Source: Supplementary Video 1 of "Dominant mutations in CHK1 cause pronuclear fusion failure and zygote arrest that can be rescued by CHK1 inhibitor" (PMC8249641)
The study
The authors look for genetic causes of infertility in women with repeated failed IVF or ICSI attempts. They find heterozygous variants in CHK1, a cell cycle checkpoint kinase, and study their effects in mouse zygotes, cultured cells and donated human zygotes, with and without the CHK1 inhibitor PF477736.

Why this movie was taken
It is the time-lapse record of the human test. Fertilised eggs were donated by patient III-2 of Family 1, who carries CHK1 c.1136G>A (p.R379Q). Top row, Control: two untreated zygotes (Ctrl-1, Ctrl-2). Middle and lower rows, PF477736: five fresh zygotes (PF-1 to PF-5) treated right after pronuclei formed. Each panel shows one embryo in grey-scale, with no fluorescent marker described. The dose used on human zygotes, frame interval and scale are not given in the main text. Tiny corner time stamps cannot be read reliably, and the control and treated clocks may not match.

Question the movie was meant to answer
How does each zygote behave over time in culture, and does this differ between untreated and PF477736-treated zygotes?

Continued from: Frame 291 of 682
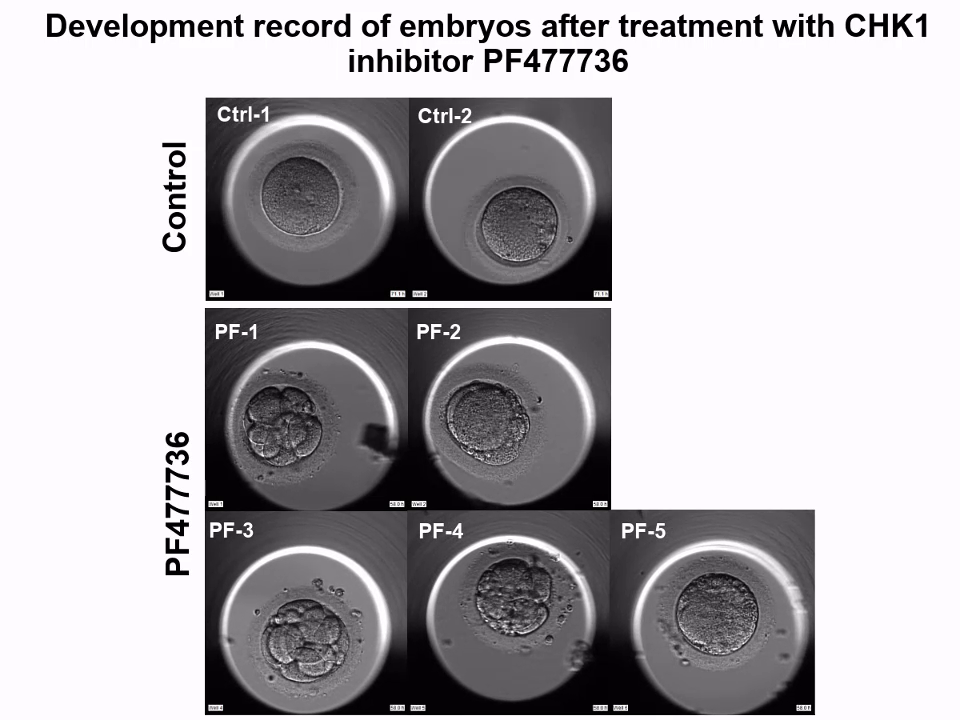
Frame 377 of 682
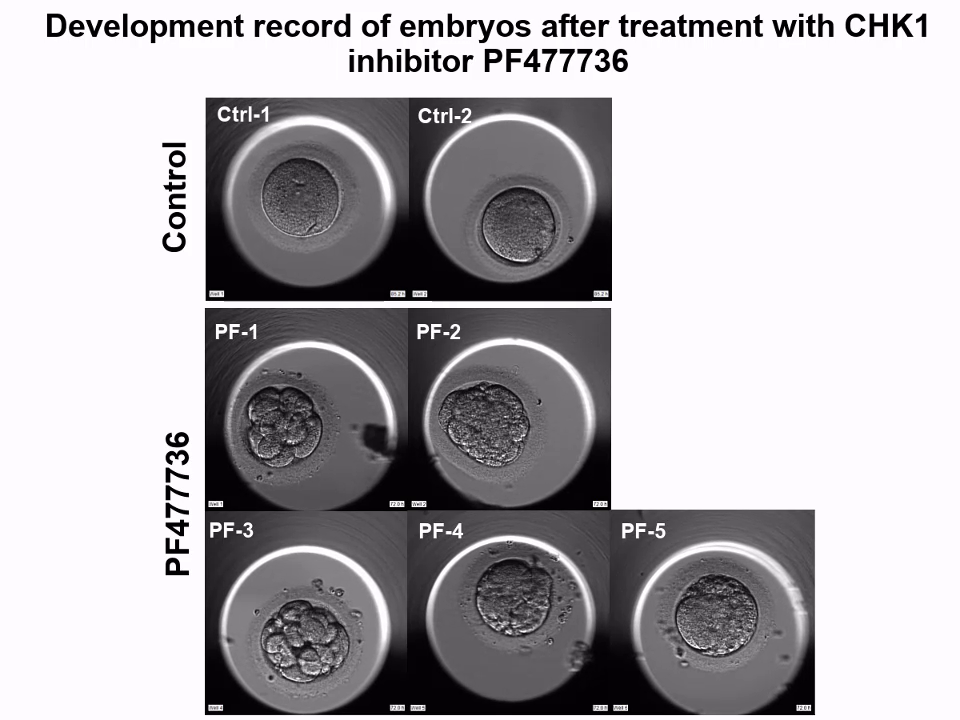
PF-2 loses what order it had. A smooth lobe spreads beside its dominant body from about 59 h, the whole surface ruffles at about 62 h, the body rounds up inside a rim of smaller lobes from about 63.5 to 66 h, and then it breaks into a mottled mass of bulges that persists to 72 h. A second attempt at mitosis with unfocused cortical contraction would fit the rounding and blebbing, but so would degeneration.

PF-3 and PF-1 remain properly cellular. PF-3 starts a fourth round of cleavage: its blastomeres shift and round from about 69 h, and at about 71.5 to 71.8 h one large cell is replaced by two smaller ones. PF-1's cells crease and rearrange at about 65 to 68 h, then round up as eight or so. Both keep distinct outlines, with no sign yet of the tight adhesion of compaction, usually a day-4 event in human embryos. PF-4 stays irregular, its lower cleft growing faint, and PF-5 coarse and undivided.

Ctrl-2 flattens along one side by 75 h, then rounds up again by 85 h without furrowing. Its arrested cytoplasm may still be changing cortical tension, although early deterioration is possible. Ctrl-1 keeps the small crease at its edge, present for many hours, without it deepening. Both remain single cells, so the arrest holds.

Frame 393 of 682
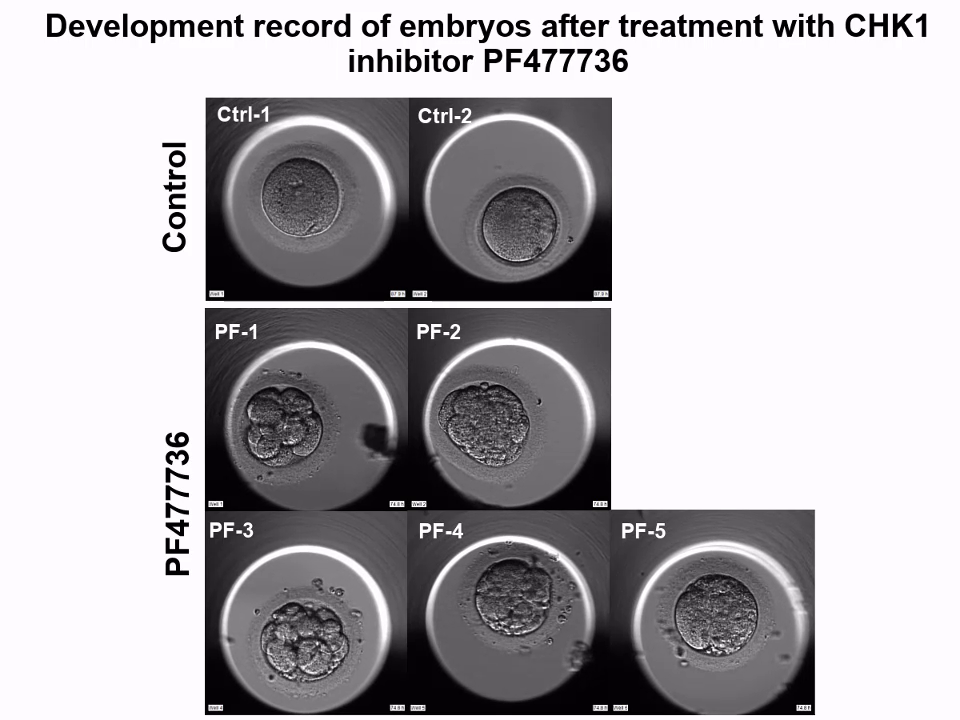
PF-3 probably completes more of its fourth cleavage round, while PF-1 rearranges its contacts with no clear new division. PF-3's cells jostle and roughen between about 72 and 73.5 h, showing several smaller outlines, then by 74.8 h they settle as smoother, rounder cells that press against broad faces; overlap prevents a count. PF-1's blastomeres change mainly between about 72.8 and 73.5 h, swelling into smoother lobes that meet along broader faces, then hold that arrangement. Cells relaxing after mitotic rounding would probably do this, and early E-cadherin adhesion might contribute, but the outlines remain too distinct to call compaction.

PF-2's large central body becomes traceable again inside its rim of smaller lobes, so I overstated its breakdown into bulges: much of that was probably reversible blebbing, with its membrane still intact. PF-4 keeps a notch between its upper lobes and a cleft across its lower part over a crowded interior, without new partitioning. PF-5 remains coarse and undivided.

Both controls stay single at about 88 h. Ctrl-1's edge crease stays as it was and Ctrl-2 stays round, so neither the crease nor the earlier flattening was the start of a furrow.

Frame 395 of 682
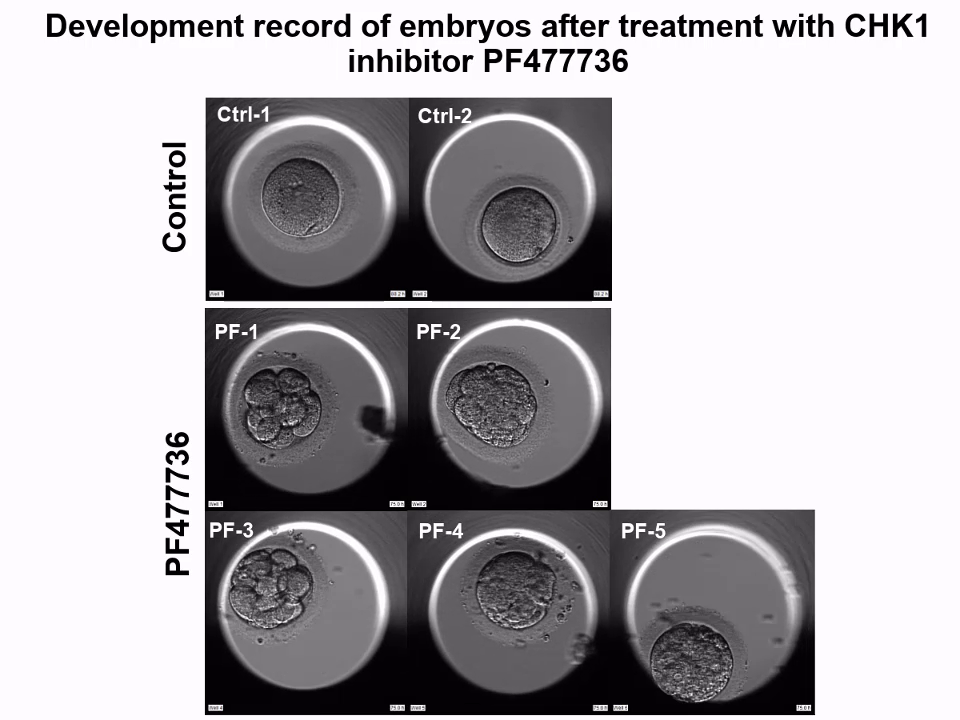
The embryos show no new division in this brief step, from about 74.8 to 75.0 h on the treated clock. PF-3 and PF-5 are abruptly displaced in their wells and PF-3 seems to have turned, while the controls stay put, so the treated dish was probably handled.

The turn is still informative. PF-3 now presents several large, rounded blastomeres with distinct clefts, so its cells kept their integrity and have not compacted. Viewing angle alters its apparent cell sizes, so cells cannot be counted by size alone; the division seen near 71.5 h rests on one cell visibly becoming two. PF-5 shows small round bodies in coarse cytoplasm, probably vacuoles or fragments, but no convincing blastomere boundaries, which still fits failed cytokinesis followed by degeneration. PF-4 shows a broader, smoother lobe beside its clefts, possibly only a new focal view.

PF-1 and PF-2 keep their arrangements, and both controls remain single cells.

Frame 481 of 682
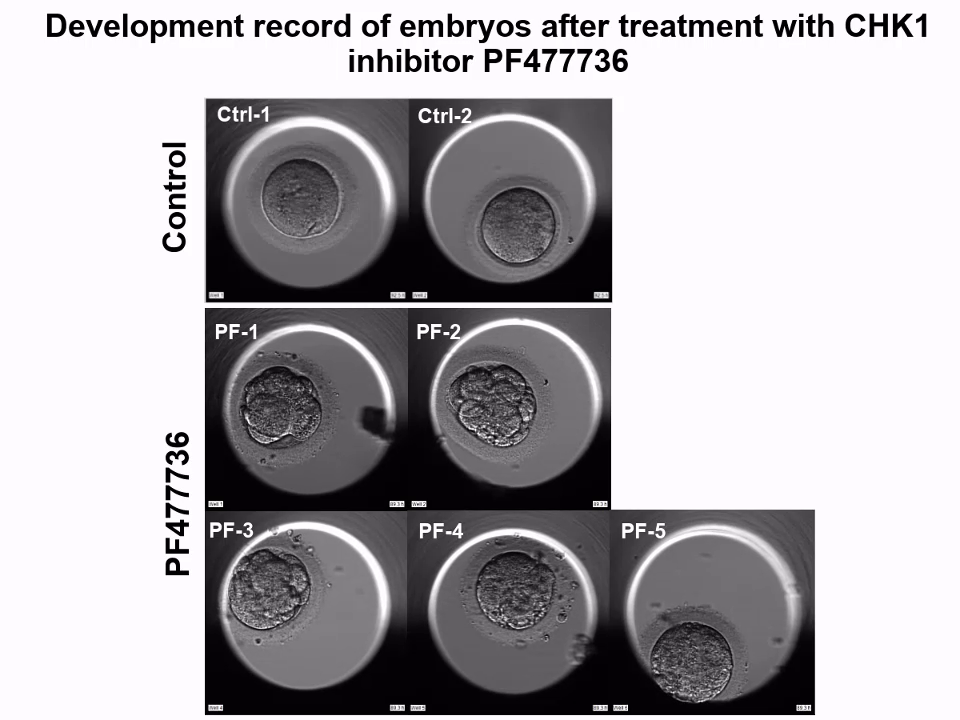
PF-3 and then PF-1 appear to begin compaction, the first cooperative step beyond cleavage. PF-3's blastomeres press together from about 77 h and most of their clefts fade by 80 to 85 h, with one paler cell at the edge the last to be drawn in, leaving a smooth shared outline; its surface is rougher again by 89 h, perhaps from renewed division or partial loosening. PF-1 first gains more and smaller rounded cells between about 80 and 84 h, probably another round of cleavage, and only then flattens them together, from about 84 to 86 h. By 89 h a broad central mass is flanked by cells that seem not to have joined it. In other embryos E-cadherin adhesion and cortical actomyosin drive this step, and day 4 is the usual human time. Fusion or degeneration could also erase boundaries, and no cavity is clear.

PF-2 bulges repeatedly, then shows several rounded lobes, whose nuclei remain unproven. PF-4 stays crowded and PF-5 coarse.

Both controls remain single cells to about 92.5 h, where their clock stops, so their unchanged appearance afterwards is not further evidence of arrest.

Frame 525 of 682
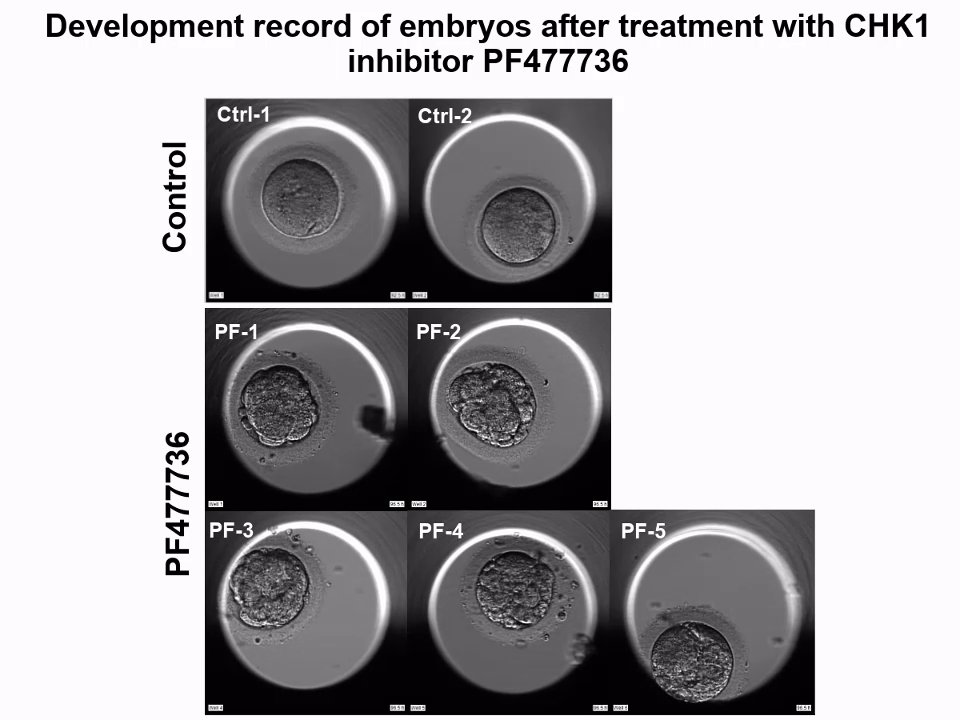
PF-1 first tightens its contacts and then partly loosens them, so its compaction is still unstable. Its flanking cells draw in against the central mass from about 90 to 94 h, leaving a smoother, rounder outline, but by roughly 95 to 96.5 h distinct lobes bulge around the edge again. Cells rounding up for another mitosis would do this, as would weak E-cadherin adhesion, and no separate daughters can be counted.

PF-3 stays largely pressed together while the creases across its middle shift. By the end it shows a paler, rounded centre inside a scalloped rim. Early fluid accumulation is possible, but a large cell at this focus would look similar, so this is not yet a blastocoel.

PF-5 begins to show an internal boundary: a fine curved line appears by about 91 h and at 95.3 to 96 h opens into a narrow crescent between smooth edges, then narrows again by 96.5 h. This suggests two membranes parting around a little fluid, as a vacuole or a gap between compartments would, so PF-5 may not be one undivided cell. PF-2 shifts from several rounded lobes to one broad body edged by smaller ones, which suggests a contractile cortex without stable partitions, and PF-4 stays crowded.

The control panels remain stopped and add no evidence.

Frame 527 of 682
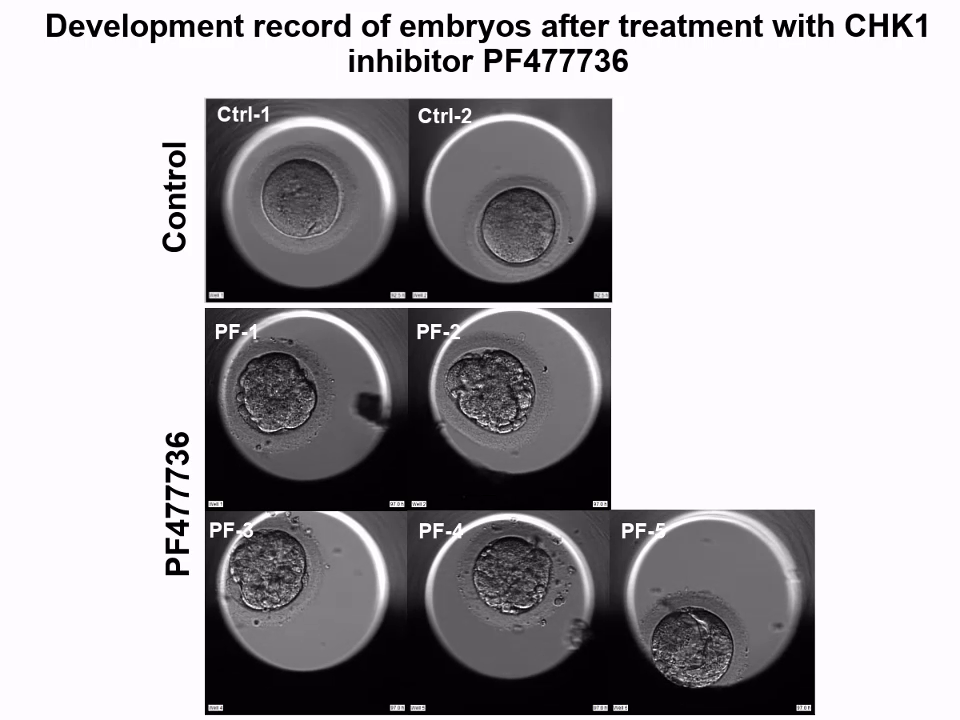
The embryos show no clear new division between about 96.5 and 97.0 h. All five treated embryos move with their wells, so the dish was probably handled or realigned, and small changes in outline may reflect a new focal plane.

PF-3 loses the paler, rounded centre within its scalloped rim and now looks mottled throughout, with a notch at one side. A stable blastocoel, held open by fluid pumped across a sealed epithelium, would be expected to persist, so my suggestion of early fluid there is weakened. PF-1 keeps a broad, closely pressed mass with shallow lobes at its edge, so its partial compaction neither advances nor reverses clearly.

PF-2's central body becomes harder to separate from its surrounding lobes, again arguing against firm partitions. PF-4 stays crowded. PF-5 shows its curved cleft again, now edged by two smooth arcs running deep into the mass. That looks more like a thin space between membranes than a passing surface fold, although a full partition cannot be traced.

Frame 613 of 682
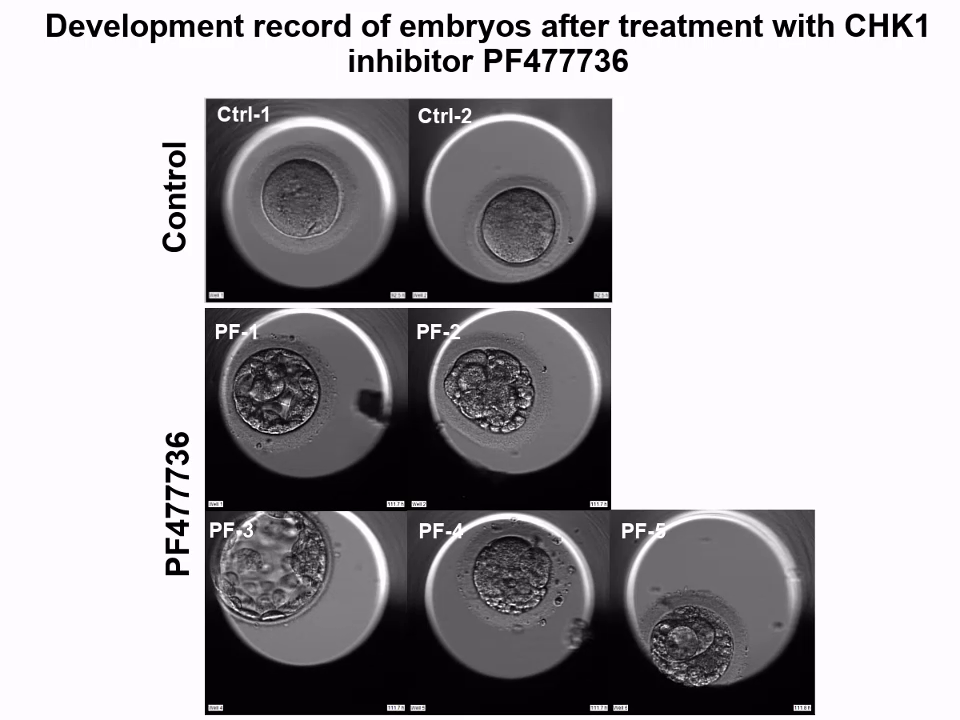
PF-3 becomes a blastocyst and PF-1 begins to follow, so released zygotes can reach the end of preimplantation development. PF-3 opens small spaces between its cells from about 98 h, which merge into a clear cavity by about 101 h; it partly shrinks back at 104 to 107 h, then expands strongly by 111.7 h, thinning its zona. A dense cell cluster at one side is probably the inner cell mass, with flatter cells at the rim as trophectoderm. PF-1 stays compact until about 105 h, opens a modest cavity by 109 to 110 h, partly collapses at 110.7 h and is refilling at 111.7 h. In other embryos Na⁺/K⁺-ATPase draws water in behind tight junctions, and leaks cause transient collapse. Cavitation makes fusion or degeneration an unlikely explanation for their earlier loss of boundaries.

PF-5 also accumulates fluid, as early as PF-3. A crescent-shaped space with smooth walls widens from about 97 h, collapses abruptly near 101 h, refills larger by 103.5 h and is lost again by about 106 h, leaving an oval body with a rounded space inside by 111.7 h. It therefore may still have been alive and transporting fluid, so I leaned too heavily on degeneration; but no epithelium or inner cell mass is recognisable, and giant vacuoles remain possible. PF-2 keeps remodelling its lobes and PF-4 stays crowded, neither with a clear blastocoel. The control recordings remain stopped.

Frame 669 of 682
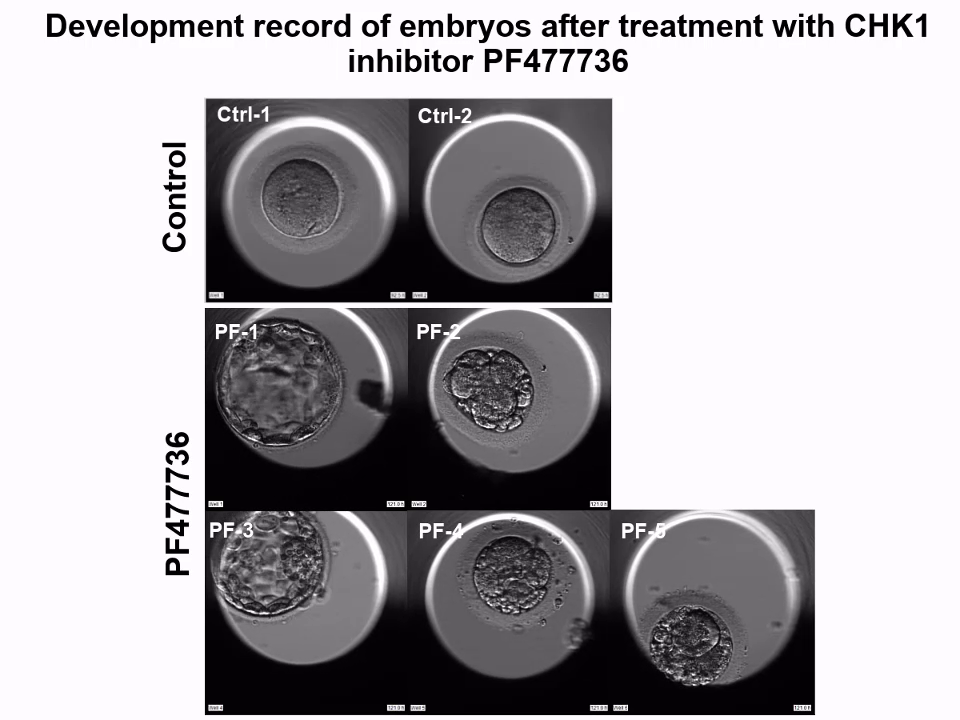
PF-1 now becomes a fully expanded blastocyst, its trophectoderm pumping and holding enough fluid to stretch the zona. It widens slowly to 114.2 h, partly shrinks back at 114.5 h, then from about 117 h swells steadily to 121.0 h, when it is about 40% wider than at 111.7 h, with a large cavity, a thin cellular rim and a thinned zona. A dense cell cluster hangs to one side of the cavity through about 119 h and is probably its inner cell mass; it is flattened or out of focus by 121 h.

PF-3 keeps its cavity and dense side cluster, but pushes rounded bulges out past its zona near that cluster from about 112.5 h. They swell and shrink repeatedly, are largest near 116 h, and leave a small remnant at 121.0 h, when the cavity itself looks slightly reduced. Cavity pressure probably forced trophectoderm blebs or fragments through a weak point, perhaps an injection hole if ICSI was used. This could precede hatching, but PF-3 has not escaped.

PF-5's rounded space enlarges to about 117 h and then fills with granular bodies. PF-4 opens a small crescent-shaped space that grows and closes between about 116 and 121 h, and PF-2's lobes keep shifting. Fluid can evidently collect in such disordered embryos, but none forms a clear blastocyst. The control recordings remain stopped.

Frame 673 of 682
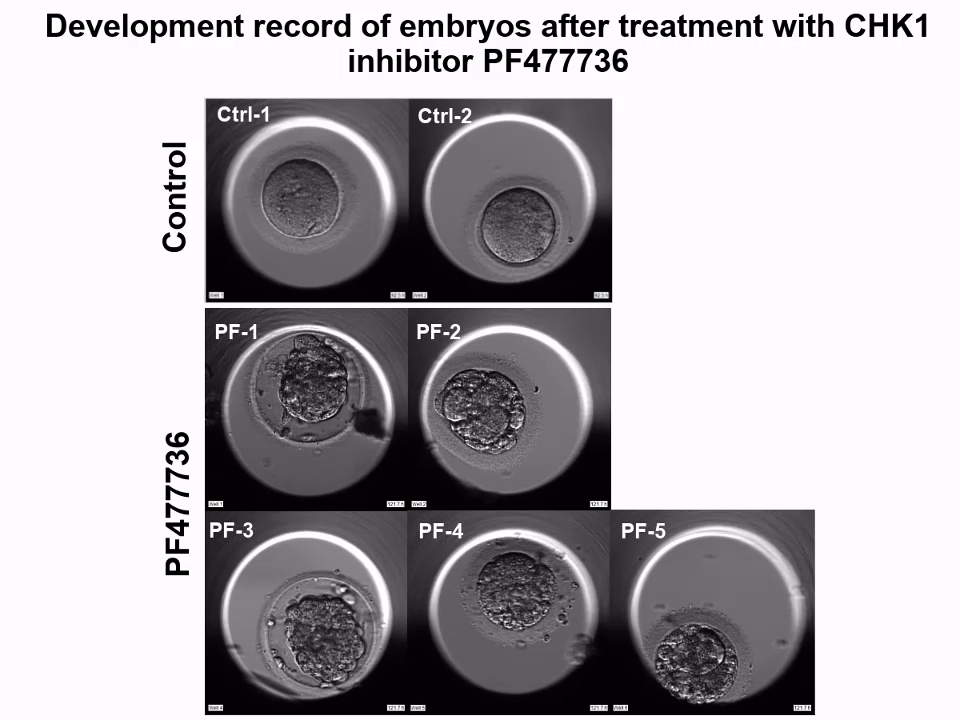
PF-1 and PF-3 lose their blastocoel fluid together, almost certainly because someone breached or drained them rather than through developmental failure. Only these two embryos are missing from their wells at about 121.5 h; by 121.7 h they are back as dense, shrunken cell masses, each inside a broad, nearly empty zona. Trophectoderm biopsy, or deliberate collapse before freezing, would explain why only the blastocysts were taken, though the procedure itself is not shown. Pipetting alone can also trigger collapse.

The cavity had been held open by ion pumping behind sealed junctions, so a leak lets the cells' tension squeeze the fluid out, while the zona stays wide for now. The cells remain cohesive and no widespread lysis is evident; in other blastocysts, resealing and renewed pumping can re-expand the cavity within hours. Until that is seen, survival is unproven.

PF-2, PF-4 and PF-5 shift with their wells but form no blastocyst, with PF-5 still holding its rounded space. The control recordings remain stopped.

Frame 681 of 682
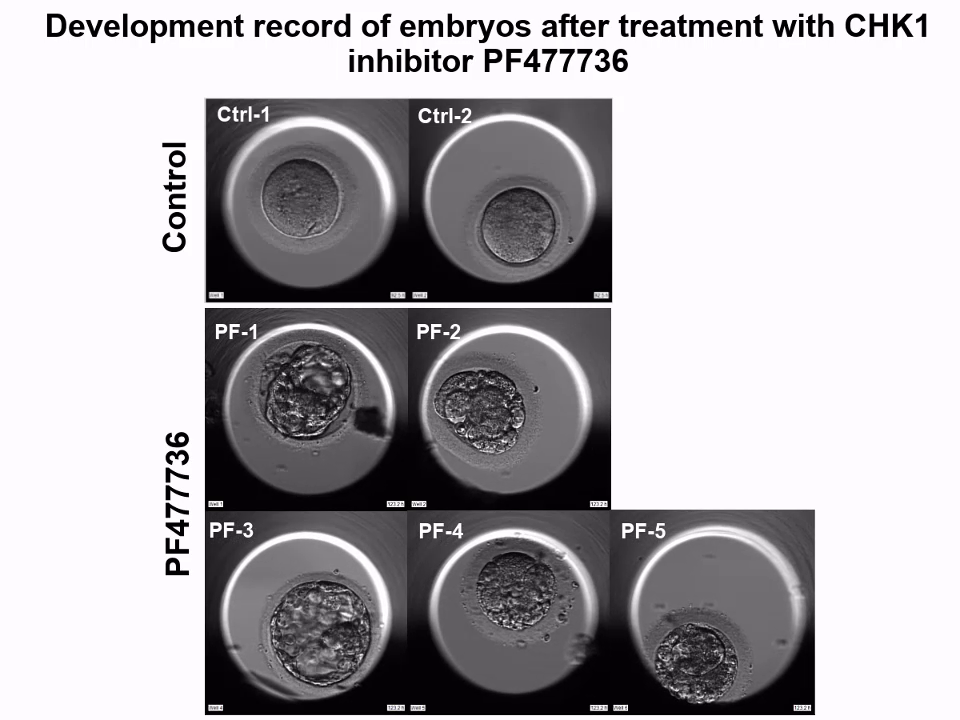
PF-1 and PF-3 refill with fluid within about an hour and a half, showing that their trophectoderm survived the collapse and resealed. By 122.4 h clear spaces open within both shrunken masses. By 123.2 h PF-3 almost fills its zona again, and PF-1 has a sizeable cavity at one side, with some cells or fragments left outside its rim. Renewed ion pumping, probably by Na⁺/K⁺-ATPase, would draw water in behind repaired tight junctions. This settles the earlier doubt about survival and makes lethal damage unlikely. The zona also looks thicker and closer around both embryos, probably through elastic recoil.

PF-2 and PF-5 change little beyond small shifts in their lobes and rounded compartment, and PF-4 stays crowded.

Overall, all five treated zygotes left the quiet pronuclear state, although PF-5 never held a clear first partition; two became blastocysts, and neither control cleaved in its roughly 92.5 h record. This supports overactive CHK1 as a reversible block, but numbers are small and the movie does not show chromosomal health.

